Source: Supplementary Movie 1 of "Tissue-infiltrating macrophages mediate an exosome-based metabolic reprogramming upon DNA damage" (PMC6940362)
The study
The authors use mice in which the DNA repair gene Ercc1 is inactivated by Lys2-Cre, which acts mainly in monocytes and macrophages, and ask how unrepaired DNA damage affects these cells, their internal membranes and what they release.

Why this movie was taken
It is one of two control movies, to be compared with two movies of repair-deficient (Er1 F/-) cells. It shows a live Er1 F/+ macrophage (the control genotype, treated as wild-type), differentiated in culture from mouse bone marrow and transiently transfected with CD9-GFP. Green is CD9-GFP; CD9 is a membrane protein used as a marker of extracellular vesicles and exosomes. The blue signal is not explained for the movies; the paper uses DAPI as a nuclear stain in fixed cells. Single panel, two-channel confocal, 24 h after transfection, at 37 °C; stacks of 3-4 sections were taken at each time point. The file has 19 frames; the frame interval is not given, and no clock or scale bar is visible in the frames supplied.

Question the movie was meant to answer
How do the CD9-GFP signal and the shape of a control macrophage behave over time?

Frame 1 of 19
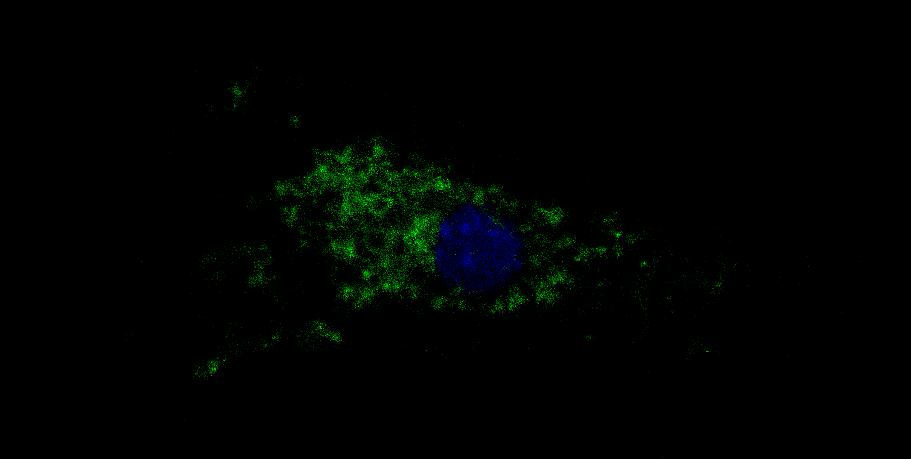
This control macrophage keeps working Ercc1, whose product, with its partner XPF, cuts out damaged DNA. The movie therefore sets the baseline for how membrane traffic and cell shape behave when repair is intact. CD9 is a tetraspanin; in other cells it travels through the ER and Golgi to the plasma membrane, and some is internalised into endosomes. There it can be sorted into multivesicular bodies, which either go to lysosomes or fuse with the surface and release exosomes. CD9 can also leave on vesicles budding directly from the plasma membrane.

At this moment the cell holds most of its CD9-GFP in a clumped, mesh-like pool on one side of the off-centre nucleus, with less on the other side. A dense cluster against the nucleus is probably Golgi or recycling endosomes, and the dark rounded gaps may be vacuoles or unlabelled organelles. Brighter spots within the nucleus resemble mouse chromocentres, consistent with a DNA dye. The cell looks elongated, but CD9 draws no continuous surface outline. Outlying patches may sit in thin processes or on material outside the cell. Single exosomes are too small to resolve, and one frame cannot show movement or release.

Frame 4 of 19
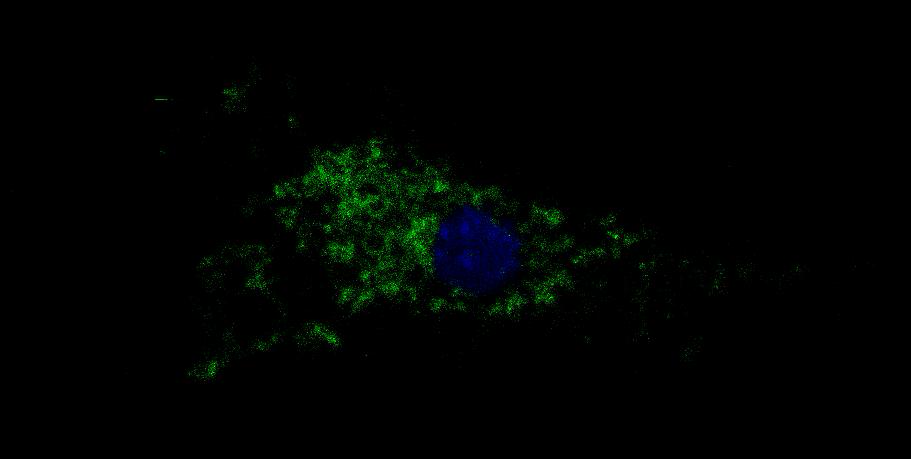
The macrophage keeps its central CD9-bearing membranes in place while CD9-GFP becomes easier to see in its thin outer regions. On the side of the main pool, the dim periphery nearly doubles in signal, and beyond the nucleus it rises by about half. The pool itself gains only about 7%, and the cluster against the nucleus about 2%, so the change belongs mainly to the thin margins. CD9 may be reaching surface membrane there, or the focus may be settling onto the flat, attached edges; the faintest signal is cut off by the display, which exaggerates the rise. Unchanged nuclear staining rules out a general brightening of the whole image.

The perinuclear cluster stays against the nucleus, as expected if a Golgi or recycling compartment is anchored near the microtubule-organising centre while cargo passes through it. Several rounded gaps in the pool also keep their places and sizes, favouring real unlabelled organelles or vacuoles over noise.

The outlying patches stay where they were, so they are probably in thin processes or stuck to the substrate. CD9 coming into view is not evidence that the cell extends, and no release is evident.

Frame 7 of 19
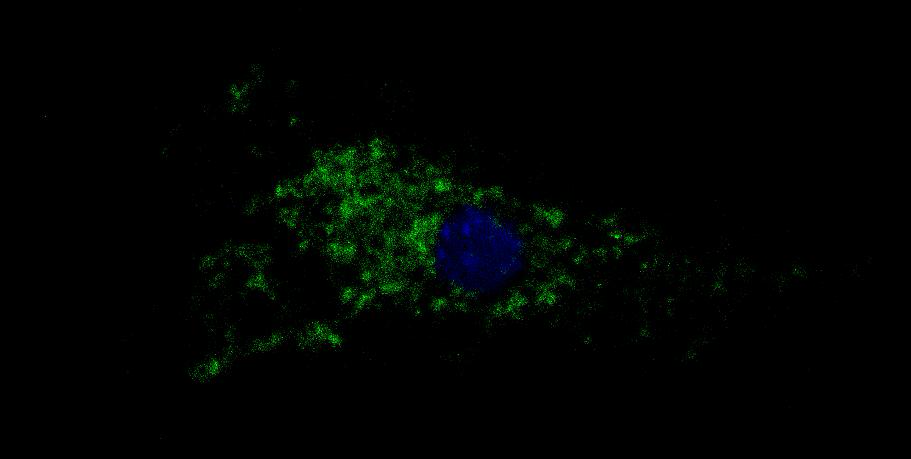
The macrophage keeps its CD9-bearing compartments in nearly fixed positions while its periphery goes on gaining visible CD9-GFP. The thin regions on all sides brighten by about half again, against roughly 10% in the main pool and little in the cluster against the nucleus. A rise on every side at once fits thin, flat margins coming better into focus at least as well as directed delivery to one process. Individual clumps in the main pool can be matched from start to end, so these are probably lasting groups of membranes. Vesicles could still be moving between them too quickly, or carrying too little CD9, to be followed here. The rounded gap in the upper pool also persists, as if it is an organelle or vacuole that is not being rapidly filled or moved.

Along the lower margin, CD9 links the previously separate outlying patches more continuously, and a thin strand runs from the patch above toward the same margin. Together they favour one thin extension of the cell, with the patches marking its edges, over scattered debris. Its far tip does not advance, so this is not evidence of extension, and no release is visible.

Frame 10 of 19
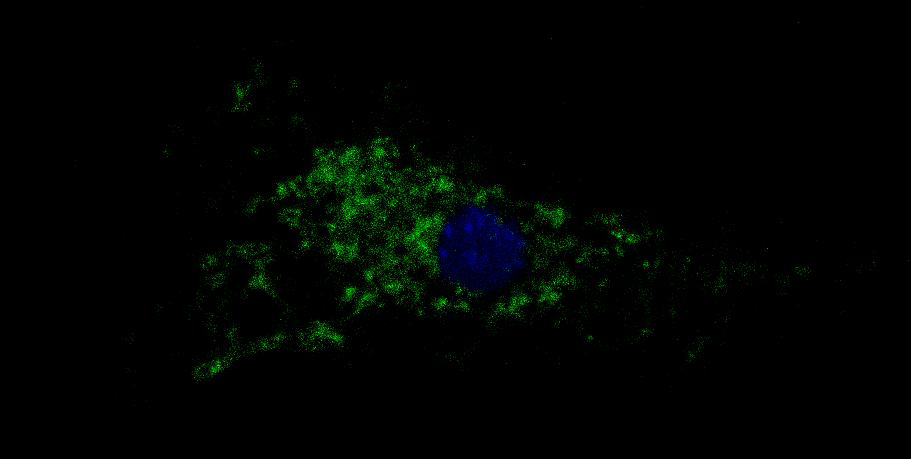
The macrophage keeps its CD9-bearing membranes in a stable layout, and the earlier brightening of its periphery slows almost to a halt. CD9-GFP in the thin region on the pool side rises only slightly further, while the region beyond the nucleus and the main pool hold level. A gain that levels off like this could mark focus settling, or a new balance between delivery and removal of CD9.

The cluster against the nucleus keeps the shape of two arms meeting at an angle, opening toward the nucleus, and its extent varies no more than noise allows. A Golgi ribbon or recycling tubules held around the microtubule-organising centre could look like this, but CD9 alone cannot identify the compartment.

The process along the lower margin is now marked by CD9 as an almost unbroken band, supporting a real cell extension, yet its tip does not advance. Nucleus and outlying patches shift together very slightly, which fits drift of the sample better than migration. CD9-GFP shows no obvious overall loss from the cell, but balanced supply and release would look the same, so this neither shows nor excludes secretion.

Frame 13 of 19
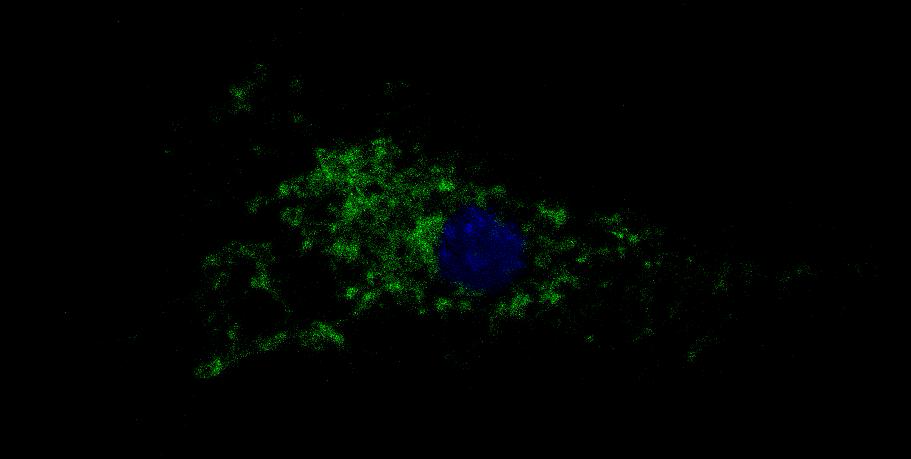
The macrophage keeps its shape and its CD9-bearing compartments in place, with no lasting reorganisation. The CD9-GFP cluster against the nucleus holds the same angled outline and overall brightness, with only frame-to-frame fluctuation. Such persistence fits an anchored Golgi or recycling compartment, though it does not identify it.

In the upper pool, the persistent gap keeps its size and shape, so whatever excludes CD9 there is neither swelling nor being filled. A growing macropinosome or a fusing vacuole would be expected to change, so a slowly changing vacuole or a lipid droplet is more likely, though this is a guess. The clumps below the nucleus and the lower process can be matched throughout, and the process tip neither advances nor retracts.

The slight shift of the whole cell turns back on itself, with nucleus and membranes moving together, as expected for sample drift and not for crawling. CD9-GFP in the pool and the periphery stays level. The control cell shows no visible shedding or overall loss of CD9, though release of single exosomes would go undetected.

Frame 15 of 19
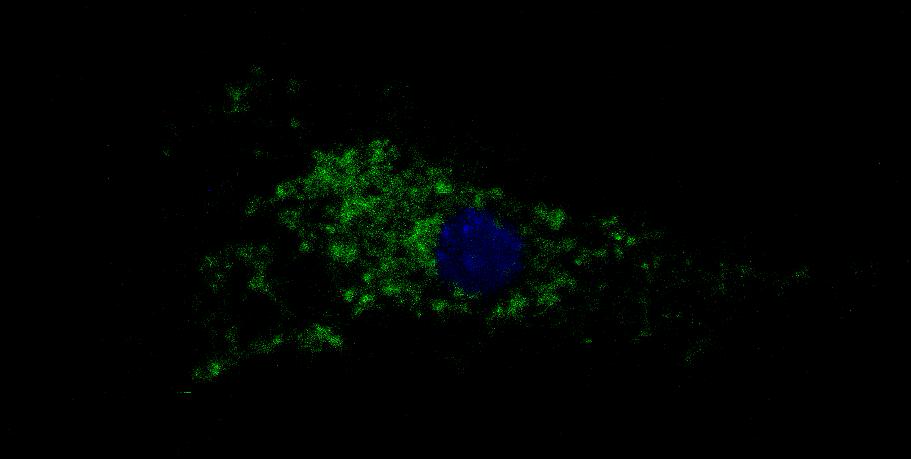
The macrophage makes no lasting change in shape or membrane layout. The CD9-GFP cluster stays pressed against the nucleus, the nearby clumps keep their order, and the upper gap is still there at the same size, so it still shows no sign of a vacuole swelling or emptying. The whole cell shifts together very slightly, again fitting drift.

Beyond the nucleus, a few compact CD9 spots vary in brightness between frames but keep their arrangement while their surroundings stay put. They could be small endosomes held in place, flickering with focus or with noise, and none can be seen to travel. A tiny streak just past the tip of the lower process appears only at the end; it occupies a single scan line, so it could be a passing particle or scan noise, and is not evidence of release.

The nucleus stays rounded, with its bright chromatin spots and no condensation or fragmentation, so this steadiness is not accompanied by visible signs of cell death.

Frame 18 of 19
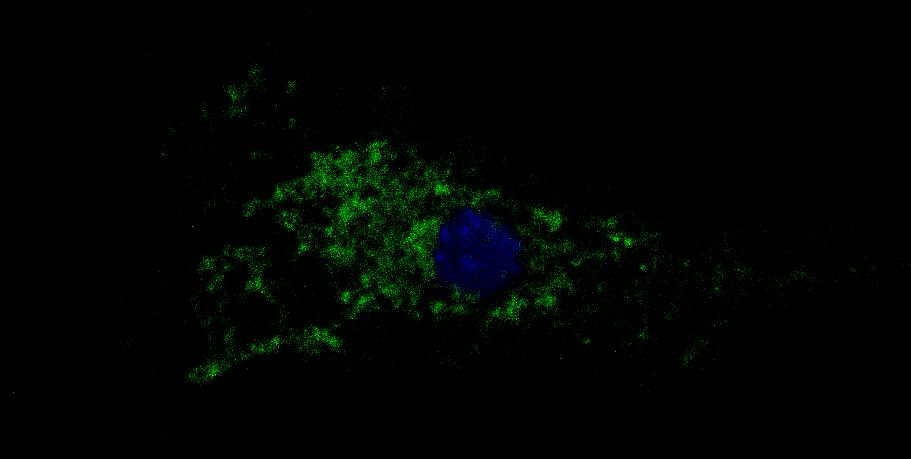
The macrophage stays in the same steady arrangement, with no lasting change in its shape or in the layout of its CD9-bearing membranes. The CD9-GFP cluster remains against the nucleus, slightly dimmer by the end, and the surrounding clumps keep their order. This persistence fits membranes held in place by the cytoskeleton, probably with vesicle exchange too fine to see here. The upper gap also remains, without net enlargement.

The thin regions on the pool side gain a little more CD9-GFP, and the lower process is now marked along its whole length; its tip moves little beyond the cell's slight overall drift. Beyond the nucleus, one compact CD9 spot becomes brighter in place, perhaps a small endosome gaining CD9 or coming into focus. The faintest patches on that side flicker near the detection limit, with no net change and so no sign of retraction.

The streak I noted beyond the process tip is gone, and another brief streak appears above the cell. They are more likely scan noise or fast-drifting particles than vesicles shed from that tip. This control cell shows no resolvable burst of release, although exosome secretion remains untested.

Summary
In this control macrophage, with working Ercc1, CD9 marks membranes that exchange cargo between the surface and endosomes; some CD9 can leave the cell on vesicles. From frame 1 to frame 18 (frame 19 is blank), the cell keeps most of its CD9-GFP in a clumped pool on one side of the nucleus. A denser cluster against the nucleus is probably Golgi or recycling endosomes, anchored while cargo passes through.

The main change is a gain of CD9-GFP signal in the thin periphery, steep at first and then slow. Between frames 1 and 7 it rises about threefold on the pool side and a little over twofold beyond the nucleus, levels off to frame 13, then edges up again, ending at roughly four and two and a half times the start. The main pool rises only about 15% and the juxtanuclear cluster hardly changes, nor does the nuclear stain. Separate patches of the lower process thereby join into a nearly continuous band. More CD9 may have entered these regions, or they may have come into focus; clipping of the faintest signal exaggerates the ratios. The cell neither migrates nor rounds up, drifting slightly one way and back, and its nucleus shows no condensation or fragmentation. The frame interval is unknown, so no rates can be given.

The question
The movie answers partly. The control macrophage is sedentary: it keeps an elongated, asymmetric layout, and its CD9-GFP stays in clumps that can be matched between frames 1, 7, 10, 15 and 18. Its lower process becomes better marked, but its tip makes no clear advance or retraction. CD9-GFP shows no overall loss, its total rising by about 40%, and no resolvable burst of release.

CD9 outlines the cell incompletely, so slight shape changes could be missed. Single exosomes are below resolution, and balanced supply and secretion would look steady, so release is not measured. In the companion movies, the second control cell also keeps its layout, whereas the two repair-deficient cells move their edges and membrane folds visibly. Two cells per genotype, with intervals unknown, cannot establish what Ercc1 loss changes; that needs more cells.

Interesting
First, the CD9-GFP cluster keeps its place against the nucleus and its angled, two-armed shape throughout. It may be a Golgi or recycling compartment around the microtubule-organising centre; I am confident of a lasting compartment, but not of its identity. Co-imaging GM130, Rab11 and a centrosome marker, then depolymerising microtubules with nocodazole, would test this.

Second, a rounded CD9-poor gap in the upper pool persists with no measurable change in size, and several others persist too. They could be vacuoles, macropinosomes, phagosomes or lipid droplets; I am fairly sure they are not noise, but unsure what they are. The second control cell holds similar dark, round bodies. Fluid-phase dextran, LysoTracker and a neutral-lipid dye would separate these.

Third, peripheral CD9 becomes clearer on every side, including beyond the nucleus, while the central pool keeps its extent. Delivery to thin processes is possible, but a focus change is at least as likely, because thin margins also become easier to see in the second control and in one repair-deficient cell; confidence in delivery is low. A membrane dye, full z-stacks and photobleaching of one process would distinguish fresh CD9 arrival from refocusing.

